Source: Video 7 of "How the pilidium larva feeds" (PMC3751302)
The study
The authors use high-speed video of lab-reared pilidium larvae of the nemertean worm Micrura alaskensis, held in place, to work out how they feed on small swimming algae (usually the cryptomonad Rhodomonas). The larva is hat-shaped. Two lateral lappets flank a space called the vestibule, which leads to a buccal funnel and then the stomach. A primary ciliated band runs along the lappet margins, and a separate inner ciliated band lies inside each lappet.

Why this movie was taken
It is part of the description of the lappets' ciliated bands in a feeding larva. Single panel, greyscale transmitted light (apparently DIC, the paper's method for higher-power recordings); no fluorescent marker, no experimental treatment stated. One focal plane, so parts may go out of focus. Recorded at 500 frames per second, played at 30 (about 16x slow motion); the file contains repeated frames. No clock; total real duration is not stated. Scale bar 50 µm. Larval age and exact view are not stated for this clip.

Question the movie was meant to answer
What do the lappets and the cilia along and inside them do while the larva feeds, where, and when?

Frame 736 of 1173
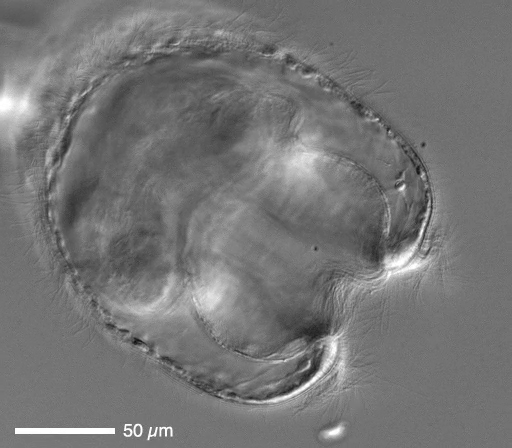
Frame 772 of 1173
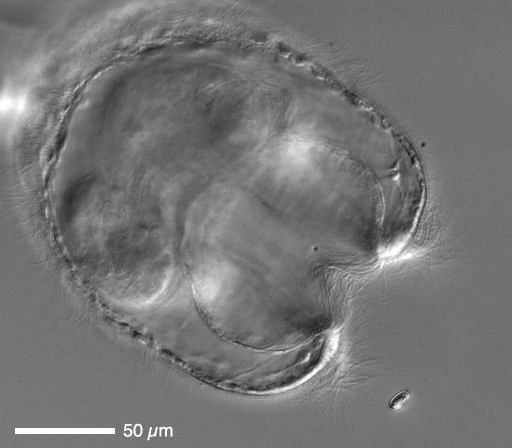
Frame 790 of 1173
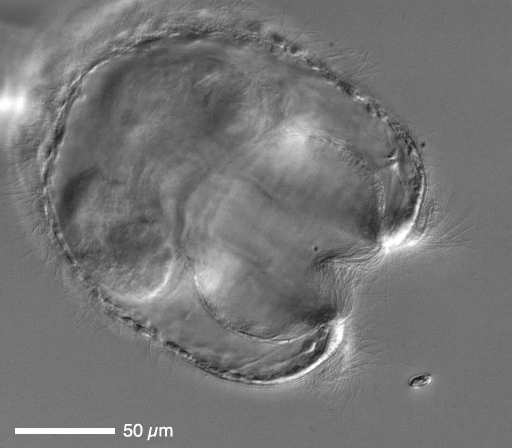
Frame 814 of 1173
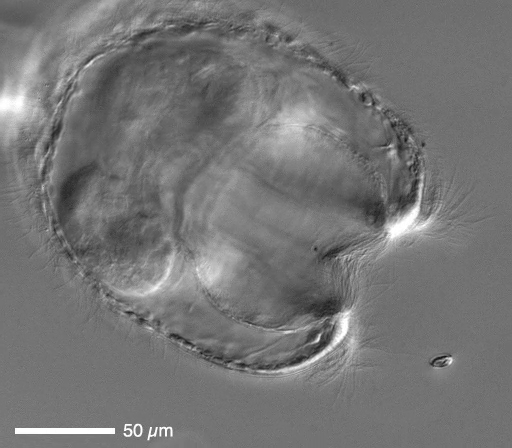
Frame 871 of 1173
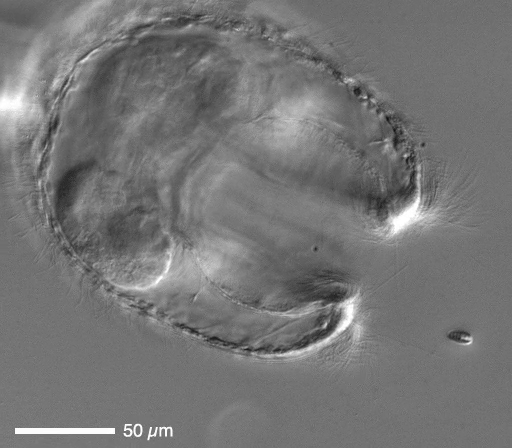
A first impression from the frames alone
The inner band stops beating but stays raised as a screen across the mouth. The frames show repeated outward strokes dying away, first on the upper margin and then on the lower. Long cilia from both sides are left meeting in a bowed, inward-pointing curtain that only drifts while the outer fans keep beating. The background describes two ciliary bands but no such held state. Being raised is therefore not the same as beating. Inference: the screen could retain food, exclude particles, or simply be the arrested posture deflected by inflow.

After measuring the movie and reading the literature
Worm larva's inner cilia hold a feeding fence
After this one larva catches an algal cell, the cilia inside its two flaps stroke outward, then their strokes largely fade while they stay raised and meshed across the opening, which is the "fence" the authors already describe from this same movie.

Two tests could not be completed: following single cilia through the hold, and tracing flow through the curtain (no tracers). Complete arrest and the function of the screen are therefore not shown.

A pilidium feeds by gulping water along with a swimming alga and must then lose the water without losing the cell. In this one larva an alga is inside the opening at frame 109. The inner cilia rise and show outward traces. By about frame 700 the strokes have largely faded, yet cilia from both lappets stay up and meet in an inward-bowed curtain. The curtain falls at about 847-887, rises with an outward sweep near 900-960, and holds again to the end. That is two hold episodes.

I measured motion on ten lines that follow the lappet tips. The share of slow-moving power rose in 10 of 10 lines, from 0.30-0.38 while beating to 0.50-0.67 in the first hold and 0.61-0.84 in the second. Camera noise is far too small to explain this. The outer fans stayed at 0.17-0.23 during the first hold. The upper lappet slowed first in both episodes, though the lag is shorter than the analysis window, and frame 640 is too early for the lower side.

Several results weaken the word "stops". In the first hold a third to a half of the power is still fast, upper outward power falls by only 34-68% per line, and it partly rebounds at 771-811. Power at 10-50 Hz stays high there, and on the lower band is higher than while beating. Three of five lower lines show no clear outward bias even while beating. The second hold is much quieter.

Other movies do not repeat the hold (0 of 5). S6 and S8 show the band rising but end too soon; S4, S5 and S9 do not resolve it.

The source paper already reports the finding from this movie. The inner cilia "remained elevated" and "erect a fence across the gap", a barricade "maintained for several seconds". Figure 5D prints the curtain, its fall and its return. Figures 1, 2, 4 and 6 add the resting posture and anatomy but no fence. What is left is a measurement of the fading stroke and its order, in one animal.

Whether the fence keeps food in, keeps particles out, or is parked cilia bowed by inflow is undecided. The authors favour barricading the exits while expelling water; I agree only as an inference. Four searches found nothing closer, and a review I opened cites this paper for feeding-related arrests. Interest is low.

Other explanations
1. Reduced or small-amplitude beating continues in the raised curtain (about 0.4 for the first hold, 0.1 for the second). For: fast power remains and 10-50 Hz power stays high at 700-830. Against: the slow share rises in 10 of 10 lines, and the second hold is nearly flat on the kymograph. Deciding test, single-cilium tracking, not achieved.

2. Fading cilia are passively bowed inward by inflow (about 0.4; compatible with the barricade). For: the curtain bows inward as the outward strokes fade. Needed: tracers, absent from this movie.

3. Primary-band cilia seen from another angle (about 0.03). Against: they arise inside the bright tip while the outer fan beats at the same time, and the authors identify the inner band.

4. Focus, drift, noise or repeated-frame artefact (about 0.03). Against: tip-following lines, the water noise test and the outer-fan control.

5. The screen keeps new particles out (about 0.1). An alga drifts nearby at frames 761-917 and does not touch the curtain, so this is untested.

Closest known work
PMC3751302 (opened, passages and figures) is the nearest: same movie, same raised screen, called a fence or barricade, same drop and rebuilding. Left over: only a measurement of the fading stroke and the order of the two lappets, in one larva.

PMC7017327 (passages opened): review of neuronal control of cilia. It reports coordinated arrests in many larvae and lists, for pilidia, "arrests upon mechanosensory stimuli related to feeding", citing the source paper among others. No held fence in the passages read.

PMC5531833 (not opened, listing): coordinated ciliary arrests in Platynereis larvae; no food screen in the listing.

PMC4017827, PMC3670813, PMC5655816 (not opened, listings): pilidium growth, nerves and trochoblasts; the openings do not mention this behaviour.

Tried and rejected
- Raw frame-difference maps did not separate beating from held cilia: contrast and lappet motion dominate.
- Fixed-position kymographs smeared with lappet movement; replaced by tip-following ones.
- Template tracking of the upper tip drifted; replaced by the bright-tip centroid.
- Lag-decorrelation and drift statistics were noisy and the run stopped on a key error after four lines.
- Single-trace amplitude measurement failed with an index error.
- Band-power ratios gave mixed results, against full arrest in the first hold.
- A single-line slow fraction alone overlaps the value for plain water; the test was rerun on 10 lines with noise subtraction.
- S6 cannot test the hold because the clip ends while the cilia still beat.

